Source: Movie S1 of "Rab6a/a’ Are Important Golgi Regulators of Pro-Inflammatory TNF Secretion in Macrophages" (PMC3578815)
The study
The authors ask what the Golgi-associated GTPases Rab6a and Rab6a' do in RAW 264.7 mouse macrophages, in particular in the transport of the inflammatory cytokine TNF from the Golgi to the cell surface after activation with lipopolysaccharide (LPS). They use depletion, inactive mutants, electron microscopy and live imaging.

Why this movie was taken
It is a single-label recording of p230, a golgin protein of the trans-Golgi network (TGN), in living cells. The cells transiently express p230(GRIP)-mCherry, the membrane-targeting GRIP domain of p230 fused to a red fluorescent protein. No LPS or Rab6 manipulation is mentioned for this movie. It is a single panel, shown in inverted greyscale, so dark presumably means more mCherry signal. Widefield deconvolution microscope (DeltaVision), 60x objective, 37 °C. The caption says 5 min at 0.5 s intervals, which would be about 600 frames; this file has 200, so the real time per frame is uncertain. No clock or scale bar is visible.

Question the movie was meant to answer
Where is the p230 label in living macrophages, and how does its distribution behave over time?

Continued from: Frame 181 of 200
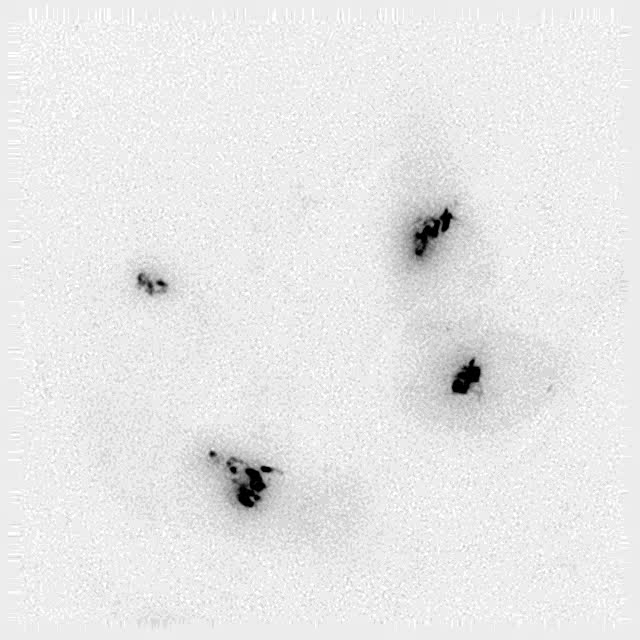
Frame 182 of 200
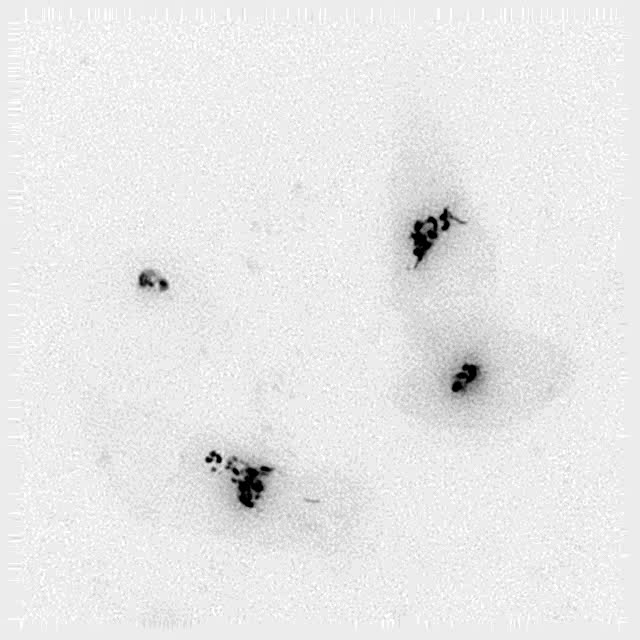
The TGN in these macrophages probably did not remodel in this single step. All four Golgi bodies change outline together while holding position, so a shift in focal plane is exposing membrane at another height. The fourth cell's TGN now resolves into a few rounded lobes, having lost its spike and fine strands, and the far end of the lower cell's outlying row becomes a cluster of puncta rather than one. The faint speck at the fourth cell's margin dims in place, as expected from focus.

The new plane sharpens the GRIP-positive rod lying free in the lower cell, well out from the TGN on the side where its tubule extends. It lies close to where the faint rod showed a few frames ago, so it is probably the same slowly moving tubular carrier. It sits off the line of that tubule, and its origin and direction are still unknown. The upper cell shows thin tubules at both ends of its looped TGN, supporting more than one exit site.

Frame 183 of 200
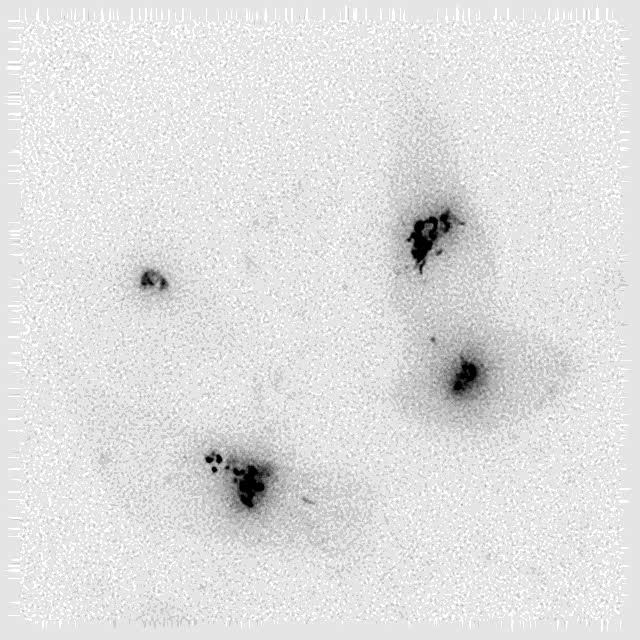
The lower macrophage's free rod is probably a genuine TGN-derived or endosomal carrier. It survives another focus change, tilting and shifting very slightly toward the Golgi body. Such a small step could be jitter along a microtubule, so it does not establish inward transport or show whether the rod came from this cell's tubule.

A GRIP-positive punctum now lies in the fourth macrophage, between its TGN and the border with the upper cell, and a short spike points from the TGN. The punctum could be a carrier that moved in quickly or one revealed by refocusing; nothing links it to the spike.

The upper cell's basal tubule persists as a wavy prong with a small separate punctum beside the TGN's flank, while the tubule at its opposite end is fainter. Haze thickens around all four Golgi bodies together, so focus probably explains much of this, including the lower TGN's blurred corner. None of the Golgi bodies moves or disperses.

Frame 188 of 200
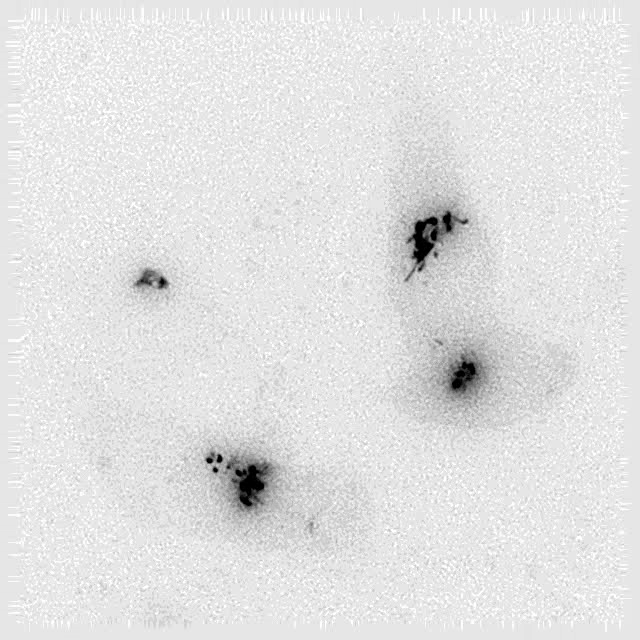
The upper macrophage's TGN is actively drawing out tubules from its base. One wavy prong becomes two, then a splayed cluster of short ones, and within two frames one of these extends into a long, straight tubule that is still joined to the TGN. The fast growth of one while its neighbours stay short suggests motor pulling, probably kinesin on a single microtubule. The tubule at the opposite end also lengthens, and no fission is visible at either site.

The lower cell's free rod swings about a quarter turn, then moves mostly sideways and ends slightly farther from the TGN, toward the cell edge. It probably changed microtubules or followed a bent one, so my earlier hint of inward movement does not hold.

In the fourth cell, the punctum stays nearly still, then stretches into a short rod and edges toward the TGN, as a tethered carrier starting to be pulled might. The main Golgi bodies and the outlying row hold position, so focus alone is unlikely to explain these changes.

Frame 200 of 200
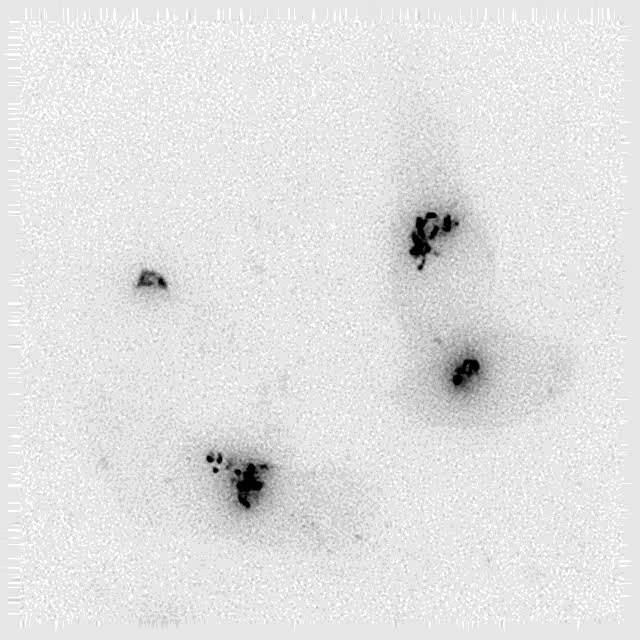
The upper macrophage probably reels its long basal tubule back into the TGN. The tubule reaches slightly farther, then shortens over the next few frames to a stub and disappears, leaving no free piece along its line, so retraction fits better than fission. A neighbouring prong at the same exit site becomes a short stalk with a swollen tip, still attached. The tubule at the opposite end also shrinks to a knob.

The lower cell's free rod appears to split in two, and the outer piece moves outward. The inner piece stays nearly still and fades, while the outer one shifts toward the cell edge in small steps, makes one larger jump, and ends as a punctum well beyond where the rod had been. A kinesin could drive this plus-end-directed run; arrival at the surface is not seen.

In the fourth cell, the carrier alternates between punctum and short rod while fading, with almost no net movement. This favours tethering and weakens my earlier hint that it was being pulled toward the TGN.

All four Golgi bodies end compact and near their starting positions. The GRIP reporter therefore marks a stable TGN with small, short-lived tubules and carriers, though cargo and surface delivery were not seen.

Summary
The TGN of these macrophages behaves as a stable sorting station that loses and regains small amounts of membrane. GRIP-mCherry reports where TGN membrane can recruit p230, which in other cells requires active Arl1. Times are frame numbers, because the real interval is uncertain.

In all four cells the Golgi body stays compact and nearly in place from frame 1 to 200, while its lobes and loops rearrange slowly. Between frames 10 and 36, a rod in the upper cell edges toward the cell tip, reverses and travels toward the TGN. By frame 61 three cells have extended tubules: the upper cell's breaks off a carrier at 49–52, the fourth cell's arc grows at 44–55 and probably detaches outward at 61–65, and the lower cell's shrinks back. At 128–141 a curved carrier in the fourth cell moves inward. The lower cell's next tubules appear near 106, at 134–146, probably ending in fission, and at 157–165, ending in retraction. At 186–196 the upper cell extends a long tubule and then apparently retracts it, and at 190–200 a carrier in the lower cell moves outward. Microtubule motors probably drive these movements. The blur at 73–75 was a focus loss, and the same Golgi bodies reappeared afterward.

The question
The p230 label sits mainly on a compact TGN, with a minor pool on thin tubules, rods and puncta, plus faint haze that is probably partly cytosolic. The main pool is stable, whereas the peripheral pool changes within a few frames. The movie answers the question fairly well: frames 1, 72, 101, 156 and 200 show the stable location clearly, and frames 18–20, 44–65, 128–141 and 182–200 show the dynamic structures, including one clear fission. Focus drift still hides the origin and end of most carriers. With no cargo, LPS or Rab6 perturbation in view, the movie does not address TNF transport, and GRIP-mCherry may not behave exactly like full-length p230.

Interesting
1. The upper cell's TGN repeatedly extends tubules from its base (frames 37–52, 69–76, 144–177 and 182–200). One releases a carrier, one seems to curl back onto the TGN, and one apparently retracts whole. This suggests a lasting exit site where only some tubules detach. In HeLa cells, Rab6 carriers also leave the Golgi at a few stable fission hotspots (PMC5665954). Confidence is high for the repeated tubulation and the one fission, moderate for a fixed site. Fast z-stacks with labelled microtubules, and depletion of Rab6, myosin II or KIF20A, could test it.

2. Some carriers move inward (frames 14–25 and 128–141), while others move outward (51–52 and 190–200). GRIP-positive membrane may therefore also return from endosomes or be recaptured. Confidence is high for the inward movement, low for its origin or for fusion with the TGN. Photoactivating the label at the TGN or at peripheral carriers, with endosomal and TNF co-labels, could establish their origin, and dynein inhibition could test the motor.

3. The lower cell's TGN keeps a group of outlying elements beside its main mass from frame 1 to 200, unlike its neighbours. These could be linked by thin membrane, be separate mini-stacks, or result from GRIP overexpression, which can displace endogenous golgins. Confidence is high that the group persists, low about its cause. Photobleaching the group, correlative electron microscopy, and staining endogenous p230 in untransfected cells could distinguish these.

